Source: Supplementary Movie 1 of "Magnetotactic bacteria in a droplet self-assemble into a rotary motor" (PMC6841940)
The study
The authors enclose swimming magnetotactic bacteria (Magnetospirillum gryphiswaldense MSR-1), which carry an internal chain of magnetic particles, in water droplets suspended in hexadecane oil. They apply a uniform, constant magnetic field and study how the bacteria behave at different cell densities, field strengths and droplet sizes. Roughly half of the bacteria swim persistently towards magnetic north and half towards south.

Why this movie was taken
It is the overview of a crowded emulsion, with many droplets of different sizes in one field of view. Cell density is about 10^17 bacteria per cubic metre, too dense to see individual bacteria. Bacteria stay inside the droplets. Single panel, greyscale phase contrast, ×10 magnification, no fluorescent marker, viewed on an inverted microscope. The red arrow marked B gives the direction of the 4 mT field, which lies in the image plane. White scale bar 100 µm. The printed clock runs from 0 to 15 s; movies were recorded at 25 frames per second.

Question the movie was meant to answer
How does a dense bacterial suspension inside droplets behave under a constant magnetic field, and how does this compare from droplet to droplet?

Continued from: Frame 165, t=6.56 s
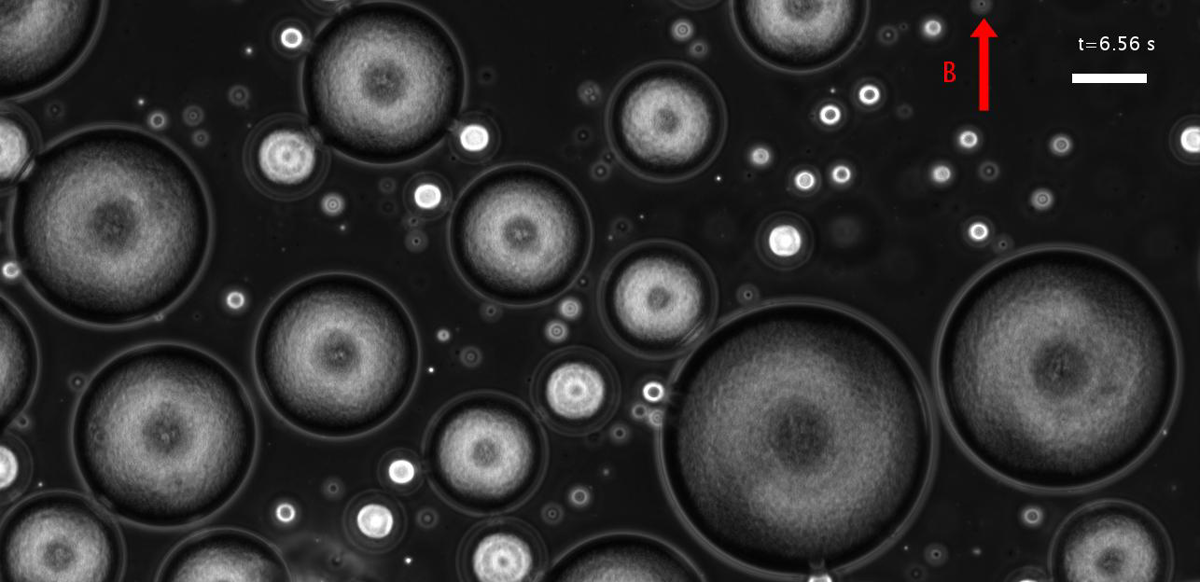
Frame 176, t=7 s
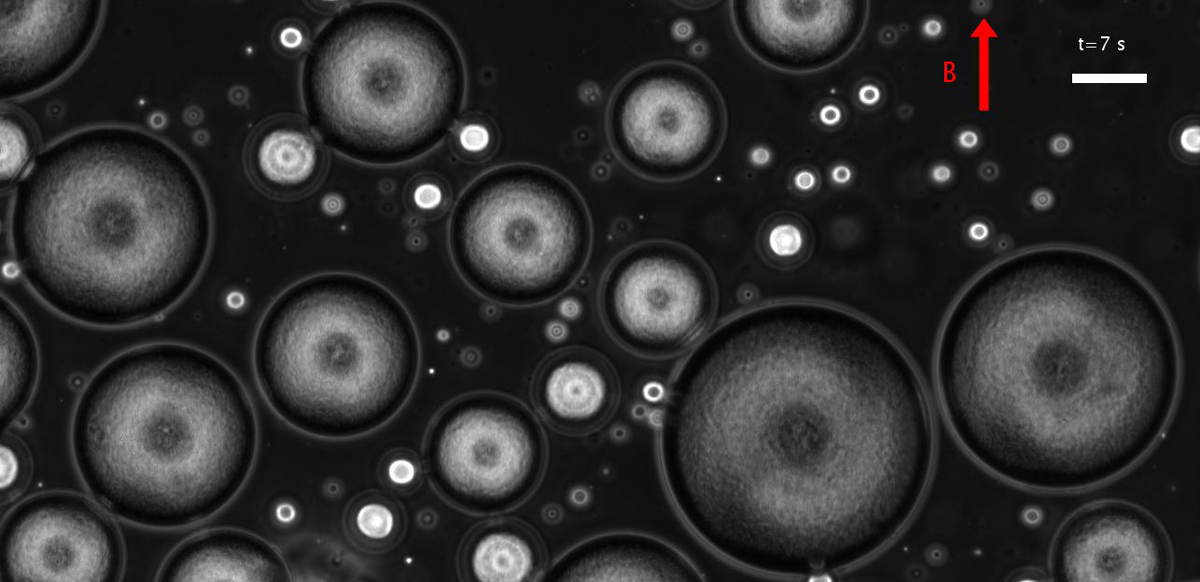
The bacteria keep turning the droplets steadily. The particle beside the second-largest droplet advances about 5 µm further along its right flank in 0.44 s, still near 10 µm/s, while the grain inside drifts at about 13 µm/s there and 18 µm/s in the largest droplet. Grain renews in droplets of all sizes while the broad shading and droplet positions hold, so there is no sign that the rotation is speeding up, stopping or reversing.

A field along B can sustain a circulation but does not by itself choose clockwise. A majority sense needs something handed or a shared history. The swimming machinery is one candidate, because rotating helical flagella and the counter-rotating body make many bacteria veer to one side near a wall: if north- and south-seekers both veered right at their opposite poles, both would drive clockwise flow. That is a guess, since single cells are unresolved, and the one anticlockwise droplet shows that any such bias can be overridden.

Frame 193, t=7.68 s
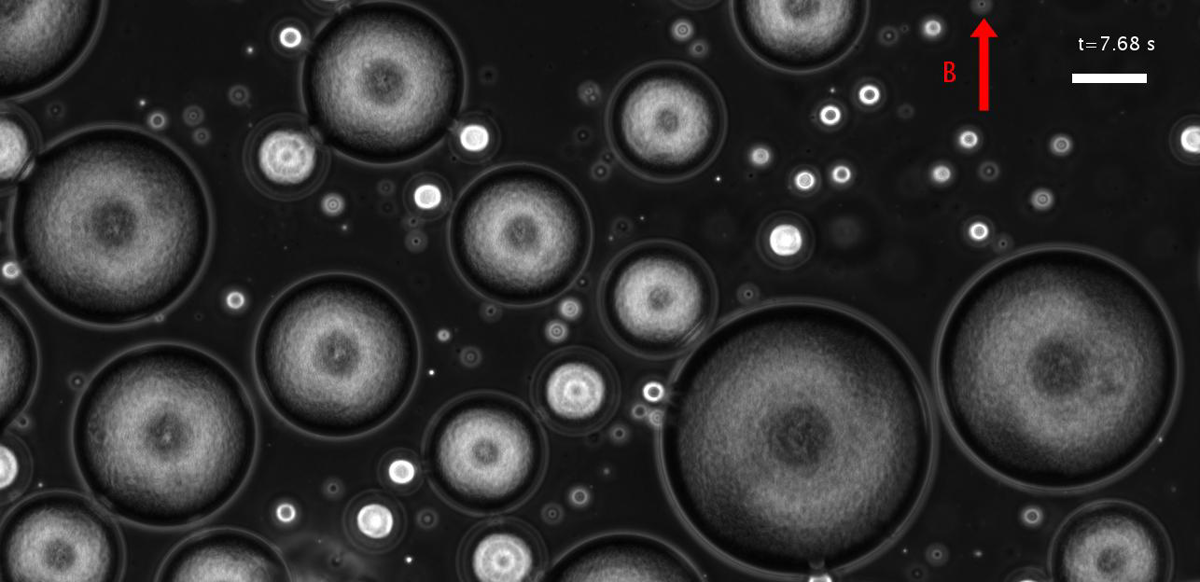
The bacteria keep driving a slow, steady rotation that the surface follows with a lag. The oil-borne particle on the right flank of the second-largest droplet moves another 7 µm or so, near 10 µm/s, on a path that bends inward with the rim, which fits clockwise dragging by the interface better than straight drift or settling. At about 165 µm from the droplet centre, that pace means roughly 100 s per turn. The grain inside goes round faster, about once in 35–50 s over the core, and in the largest droplet drift speed rises almost in proportion to distance from the centre out to about half the radius, as in a nearly rigid rotating core.

Viscosity would stop oil flow around so small a droplet within hundredths of a second, so the motion is not coasting: something must drive the fluid continuously. The grain renews in every droplet without changing the broad shading, and core and surface share the same sense.

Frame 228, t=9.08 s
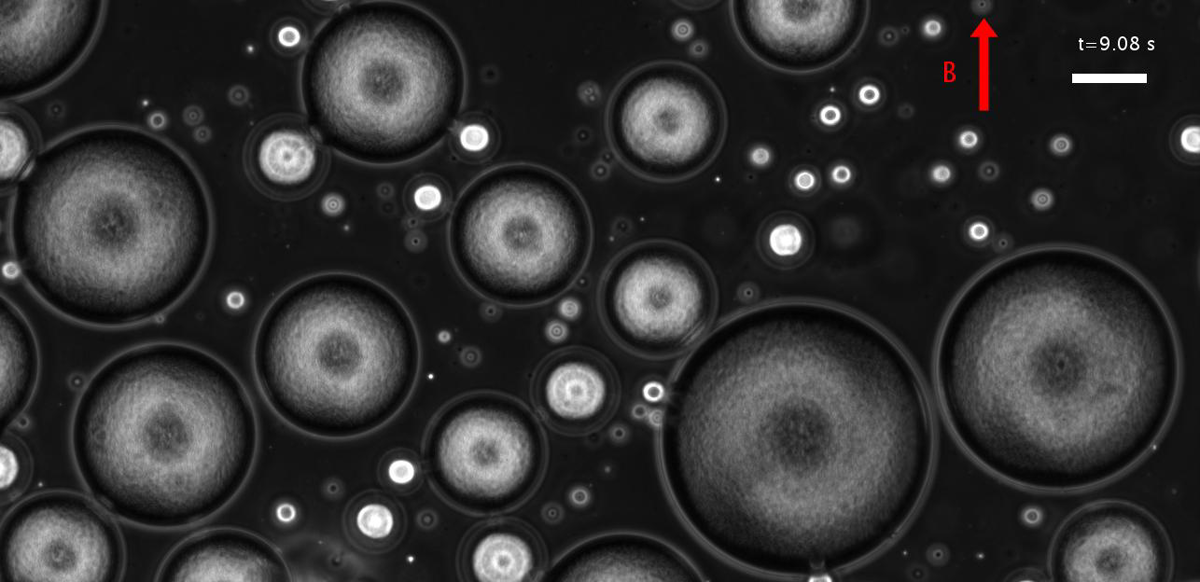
The bacteria still drive a steady clockwise flow in nearly all droplets, and its geometry at the surface is now better constrained. The oil-borne particle beside the second-largest droplet travels about 14 µm in 1.4 s, still about 10 µm/s, while staying about 167 µm from the droplet centre. It has therefore swept about 5° along a concentric path, as dragging by the interface predicts and settling does not.

Two other particles fit the same sense: one above the large left-hand droplet creeps rightward at about 3 µm/s, and one right of a mid-sized droplet drifts downward at about 4 µm/s. That second particle lies farther from its interface, where dragged oil should move more slowly, so the difference says little about how droplet size affects rotation.

Cells keep renewing the grain without building caps. Agreement across most separate droplets favours a shared magnetic cue with some common bias, but one droplet still turns anticlockwise at about 5 µm/s, so the bias is not absolute.

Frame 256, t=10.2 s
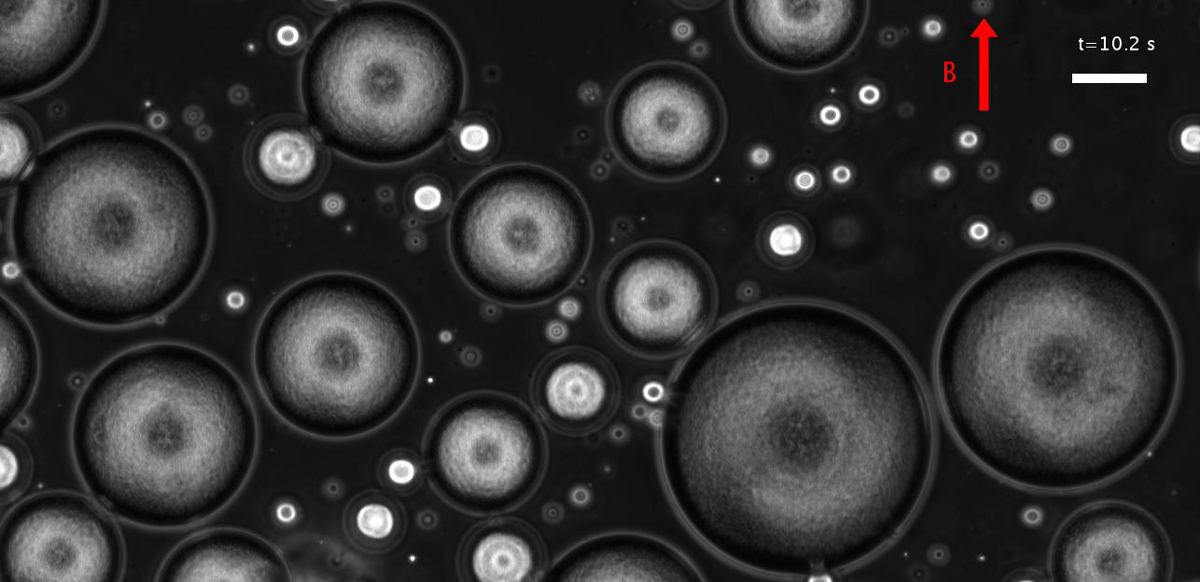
The bacteria keep most droplets rotating clockwise at a steady rate. The oil-borne particle beside the second-largest droplet moves another 12 µm in 1.12 s, still about 10–11 µm/s, and follows the rim from the right flank toward the bottom. A particle above the large left-hand droplet also creeps rightward, in the same sense. The grain inside these two droplets drifts at about 12 and 10 µm/s, and no polar caps build.

Swimming alone exerts no net torque, so sustained net rotation of the oil points to a torque from the field acting on the magnetosome chains. Turning a droplet this size at this pace would need roughly 1–2 × 10⁻¹⁴ N·m. With a measured MSR-1 moment of about 2.4 × 10⁻¹⁶ A m² (PMC5472611), that is only about one percent of the maximum torque from its nearly two million cells. A small average tilt, anticlockwise off B, would suffice. Propulsion against the wall probably maintains that tilt, though no tilt can be resolved here.

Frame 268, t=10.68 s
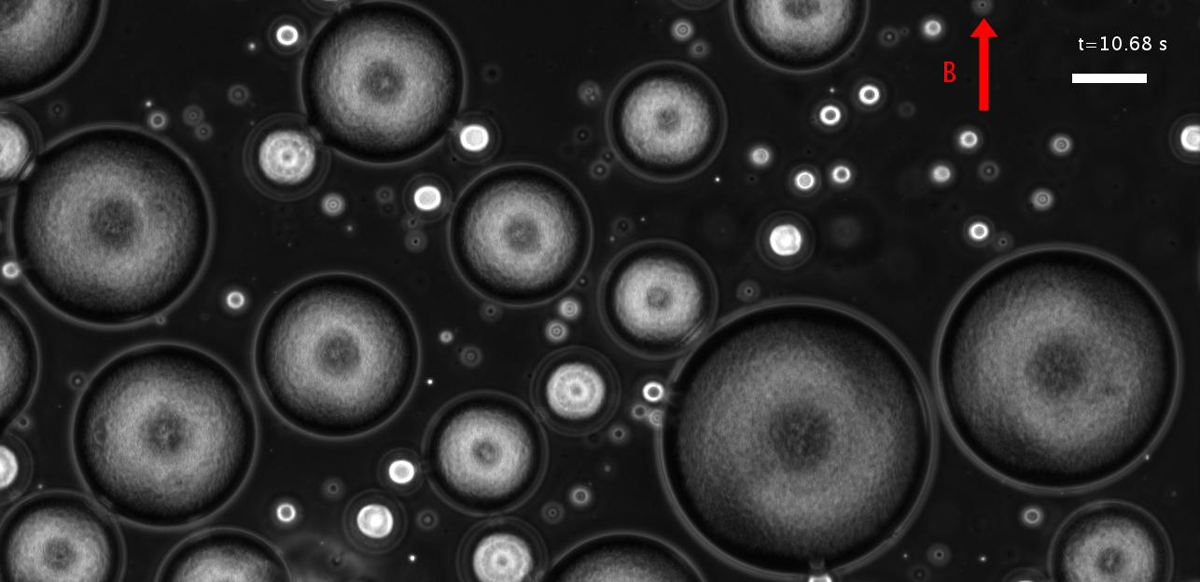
The bacteria hold the droplets in the same slow rotation. The oil-borne particle beside the second-largest droplet moves some 5 µm farther along the lower right rim in 0.48 s, still about 10 µm/s, so the driving torque shows no sign of rising or failing. Inside that droplet the grain drifts at about 13 µm/s and in the largest at about 18.

In the mid-sized droplets, the grain around the grey centre forms ripples and short arcs that lose half their likeness within about 0.1 s. That is far quicker than the droplet turns, so local swimming and overlapping cells must remake the texture, with the shared clockwise flow superimposed; only the average shift of many features reveals it.

A dark mark within the image of the second-largest droplet and a small ring over the flank of a mid-sized one both stay in place. They probably lie outside the swimming suspension, above or below it, so their stillness is not evidence against the internal flow.

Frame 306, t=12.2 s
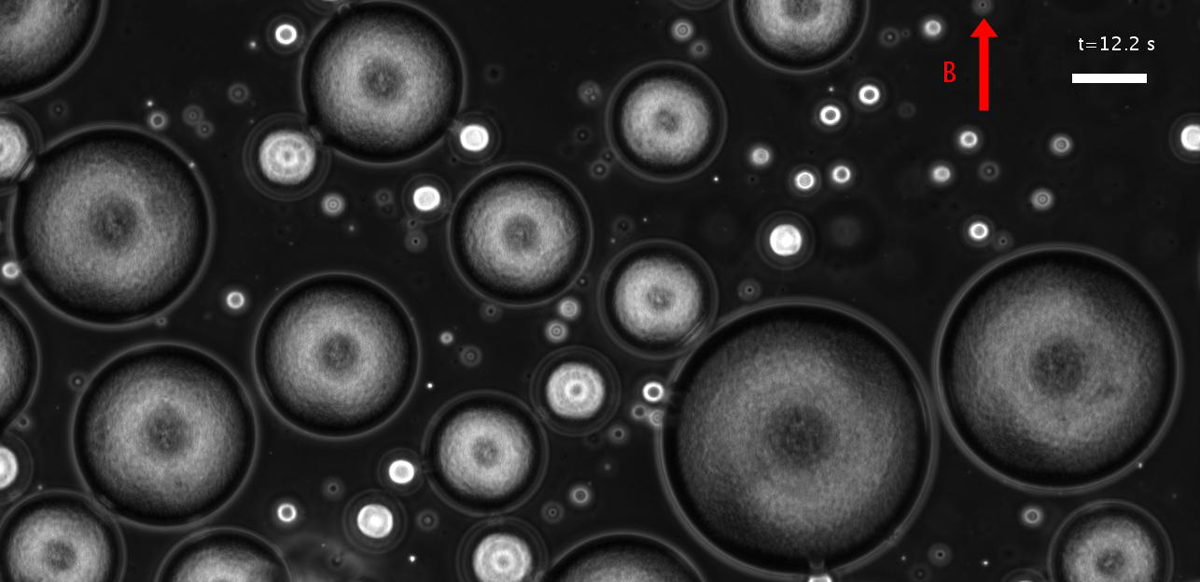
The bacteria keep turning the droplets at an unchanged rate. The oil-borne particle beside the second-largest droplet moves about 15 µm in 1.52 s, still near 10 µm/s, and follows the rim through another 5° of arc. Cells renew the grain everywhere without building polar caps.

A second particle, to the right of a mid-sized droplet about 215 µm across, creeps steadily downward at about 3.5 µm/s, also clockwise. Oil dragged by a rotating sphere slows with distance squared, so its gap from the interface explains only part of the difference: surface speed there is probably near 4–5 µm/s, against about 10 µm/s on the larger droplet. The interiors rank the same way. Mid-radius drift is about 19 µm/s in the largest droplet, 13 in the second largest, 9–11 in those of 190–265 µm and 4–7 in those near 160 µm. That fits magnetic torque summed over cells throughout the volume, which would make speed rise with radius, though the image blurs together many depths, so it remains tentative.

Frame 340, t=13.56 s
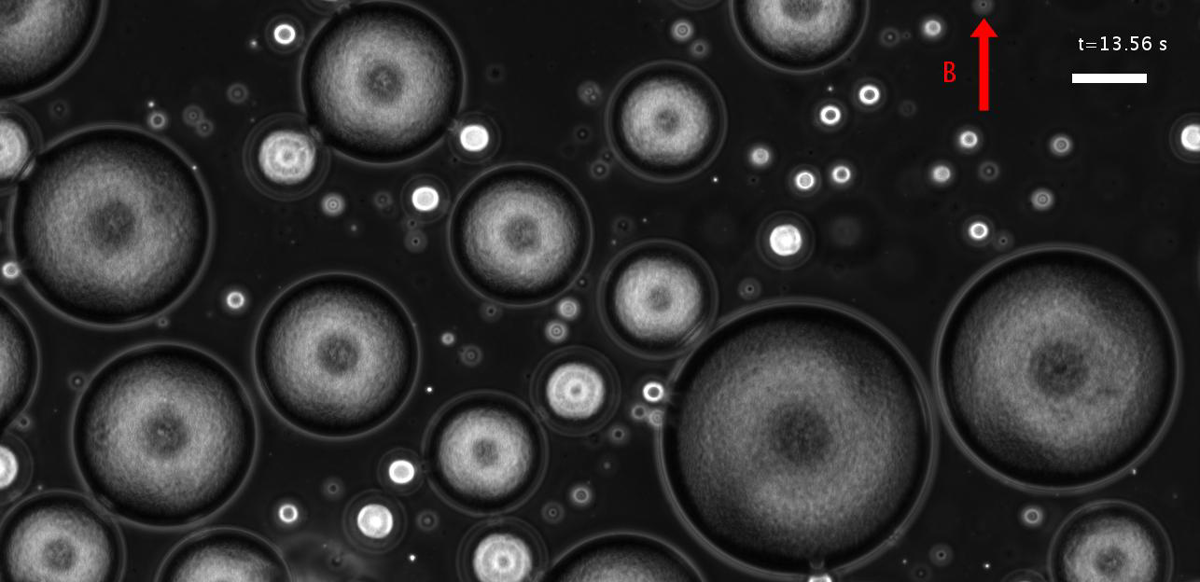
The bacteria keep all the measurable droplets but one turning clockwise, with no sign of tiring. The oil-borne particle beside the second-largest droplet moves another 12 µm in 1.36 s, about 9 µm/s, down and inward along the rim, while the one right of the 215 µm droplet creeps downward at about 4 µm/s. The exceptional droplet below the second largest still turns anticlockwise at about 4–5 µm/s. Cells renew the grain and build no polar caps.

A third droplet can now be compared at its surface. Close to the upper right rim of the large left-hand droplet, about 265 µm across, a particle slides right and down by roughly 5 µm, near 4 µm/s. That is again clockwise, strengthening the case for a shared cue. However, it is no faster than the surface speed inferred for the 215 µm droplet, although its interior drifts slightly faster, at about 10 against 8.5 µm/s. So oil tracers alone do not show that speed rises simply with radius; particle height, or drag from the floor and neighbouring droplets, could also matter.

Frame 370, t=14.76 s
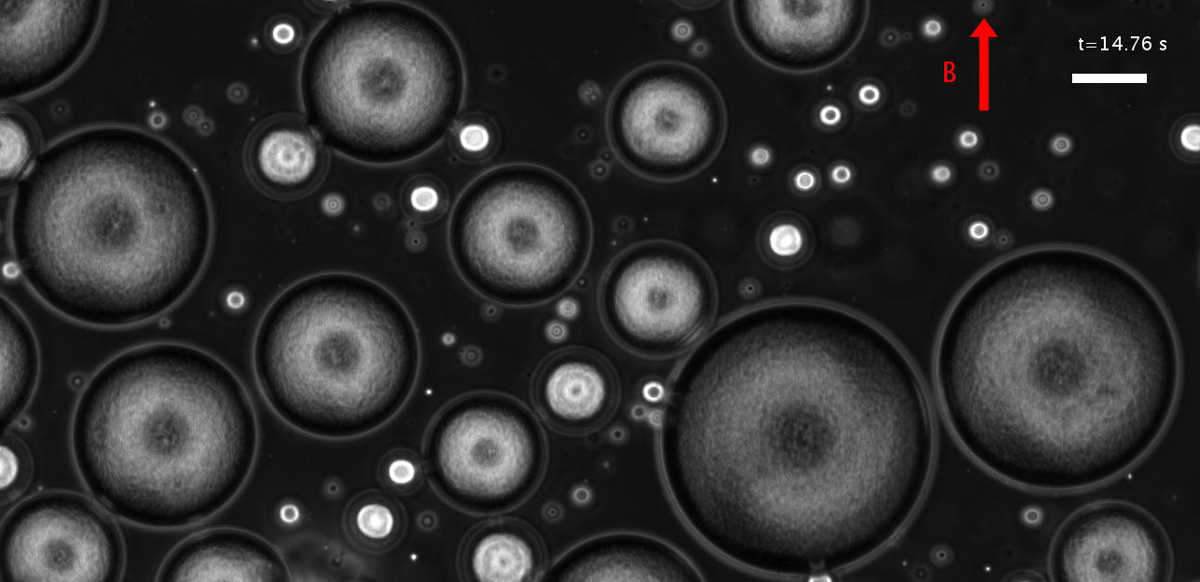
The bacteria keep the droplets turning to the end of the record, and the oil between droplets shows why neighbours matter. Between two clockwise droplets about 215 µm across, a faint particle above the lower one creeps rightward at roughly 3 µm/s, while a small bright droplet just beneath the upper one slips leftward by a micrometre or two. Two rotors turning in the same sense would shear the oil between them in exactly these opposite directions, and a shared drift could not.

The opposite case lies below the second-largest droplet, whose neighbour turns anticlockwise at about 5 µm/s. There the facing surfaces move the same way, like meshed gears. The particle on the second-largest rim heads into this gap and moves about 9 µm in 1.2 s, slowing to nearly 8 µm/s as it drifts a little away from the rim. Such differences make tracer speed a poor guide to how rotation depends on droplet size. The particle on the left-hand droplet still slides down its rim at about 3 µm/s, and cells renew the grain without building polar caps.

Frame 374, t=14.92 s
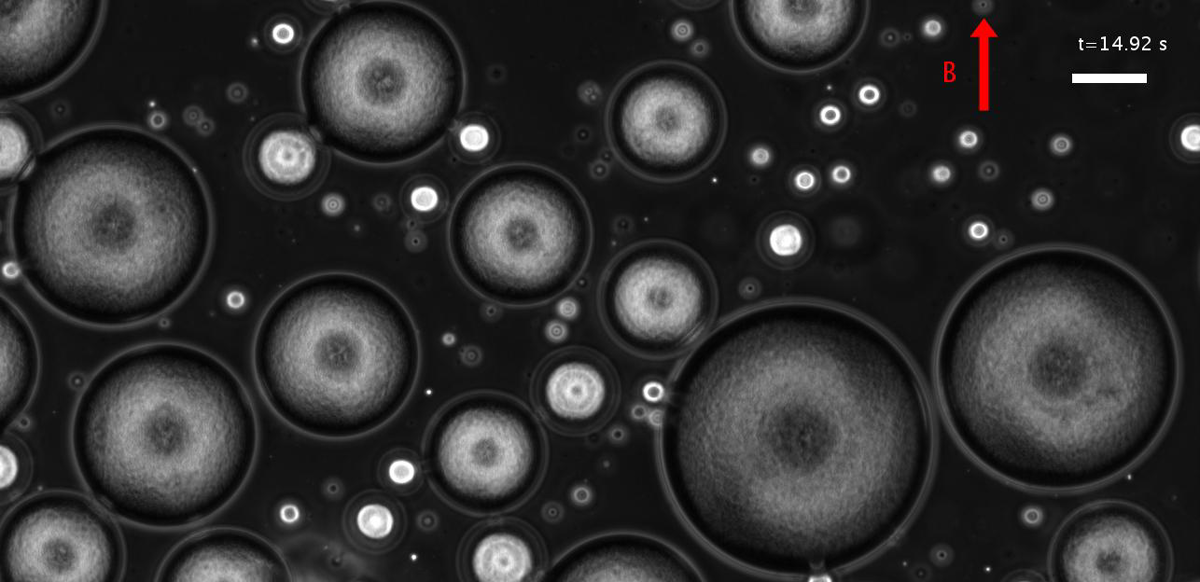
The bacteria keep renewing the grain without building polar caps, and nothing larger changes. In 0.16 s a rim particle shifts only about 1 µm, too little to time, but the grain inside the largest droplet still drifts clockwise at roughly 20 µm/s.

A plain clockwise flow tilts cells clockwise, and the field's restoring torque on them would oppose that flow. The wall can supply the opposite tilt. If flow carries cells just past each pole, toward the dark, slow flanks, a cell pressing into the sloping wall there is turned anticlockwise, and the field twists it back clockwise, feeding the flow. Single MSR-1 cells in microtraps do show such a competition between wall and magnetic torque (PMC9365388). Such a loop would amplify either sense, so a small bias might make most droplets agree while one turns anticlockwise, as here. In a companion recording by the same authors, reversing the field reversed the rotation, so history or displacement of the crowded zones may matter more than fixed handedness. This remains a guess, since cell tilt cannot be seen.

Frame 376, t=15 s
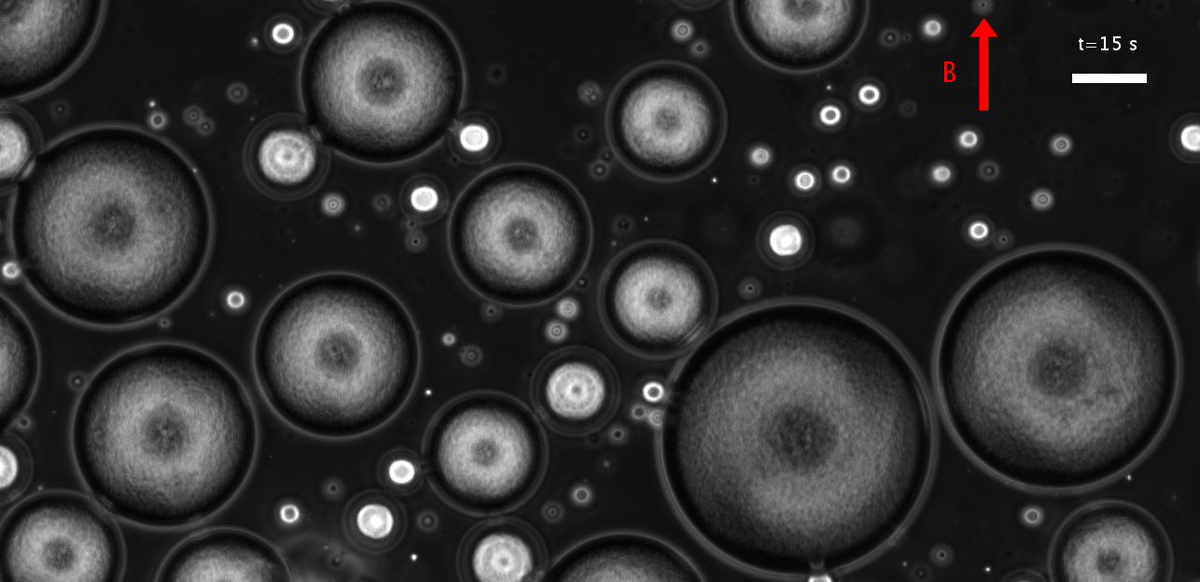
The bacteria are still swimming vigorously when the record ends. In 0.08 s a typical MSR-1 cell would cover only about 2–3 µm, roughly a body length, yet that is enough to alter the fine grain. The surface rotation would carry a rim particle less than 1 µm, so this interval cannot test the oil flow.

The second-largest droplet still has its dark, slow flank just clockwise of the field-facing pole, while the grain inside it is replaced. This fits north-seekers being held against the wall and shifted by clockwise flow as individual cells exchange, although droplet optics could contribute.

Across the 15 s, the grain inside the droplets and the particles outside them agree on sustained rotation, steady to within about a tenth in the largest droplets: clockwise in all measured droplets but one, which turns anticlockwise throughout. Swimming and field torque on wall-tilted cells probably power it. Still open are the exact dependence on droplet size and what selects the sense; no field reversal was made in this record.

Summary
The dense MSR-1 suspension behaves like a living motor. Flagella propel the cells, magnetosome chains let the field align them, and the droplet wall holds them in. From 0 to 15 s the fine grain the cells make is constantly renewed, half of it within about 0.1 s, yet it drifts coherently around each droplet centre from the first frames on. At mid-radius the drift is about 18 µm/s in the largest droplet, 12 in the second largest, 8–10 in those of 190–265 µm and 4–7 in those near 160 µm. No polar caps grow and speeds stay steady, so the state was established before the clock started.

The rotation drags the oil. A particle beside the second-largest droplet follows its rim clockwise at about 10 µm/s for most of the record, covering about 120 µm; slower tracers around other droplets, about 2–7 µm/s, mostly agree.

Sustained rotation in so viscous a system needs continuous torque. The field probably supplies it through cells tilted at the wall, while swimming maintains the tilt. The droplets do not migrate together, though one shifted about 5 µm.

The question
Under a constant field, the dense population turns each droplet into a slow rotor with its axis perpendicular to the image. Of 14 droplets measured, 13 turn clockwise in this view; one, cut off by the frame edge below the second largest, turns anticlockwise throughout at about 5 µm/s. Rotation is roughly rigid in the core of the largest droplet and slower near the wall.

Drift speed rises with droplet size here, but the view mixes many depths, and a companion recording at higher magnification shows about 12 µm/s in a droplet only 110 µm across, so this is not a size law. This record has no field-off or reversed-field control. In the authors' companion recordings, a droplet without field shows no net rotation, switching the field on starts clockwise rotation within a second or so, and reversing the field reverses it. That supports the field as the cause.

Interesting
First, the nearly shared sense. A field in the image plane does not by itself choose clockwise, so a handed swimming bias or a shared history may. The anticlockwise droplet shows that the other sense is also stable, and the companion reversal argues against fixed handedness alone. I am confident of the senses, unsure of the cause. Repeated field-on trials in the same droplets, with non-magnetic or non-motile mutants, would test it.

Second, the two largest droplets keep dark flanks just clockwise of both poles, where flow falls to about 6 and 2 µm/s against about 15 and 12 near the poles. These may be crowded, torque-producing zones whose cells exchange. Confidence is high for the slow flow and moderate for crowding, because optics could add shading. Fluorescent cells imaged confocally would decide.

Third, neighbours interact through oil. Opposing tracer motion between two clockwise droplets fits shear between like rotors, while facing surfaces of opposite rotors move together like gears. A small droplet at one rotor's upper left moved about 20 µm outward, against simple clockwise dragging, and is unexplained. Beads tracked around isolated and paired droplets would test it.

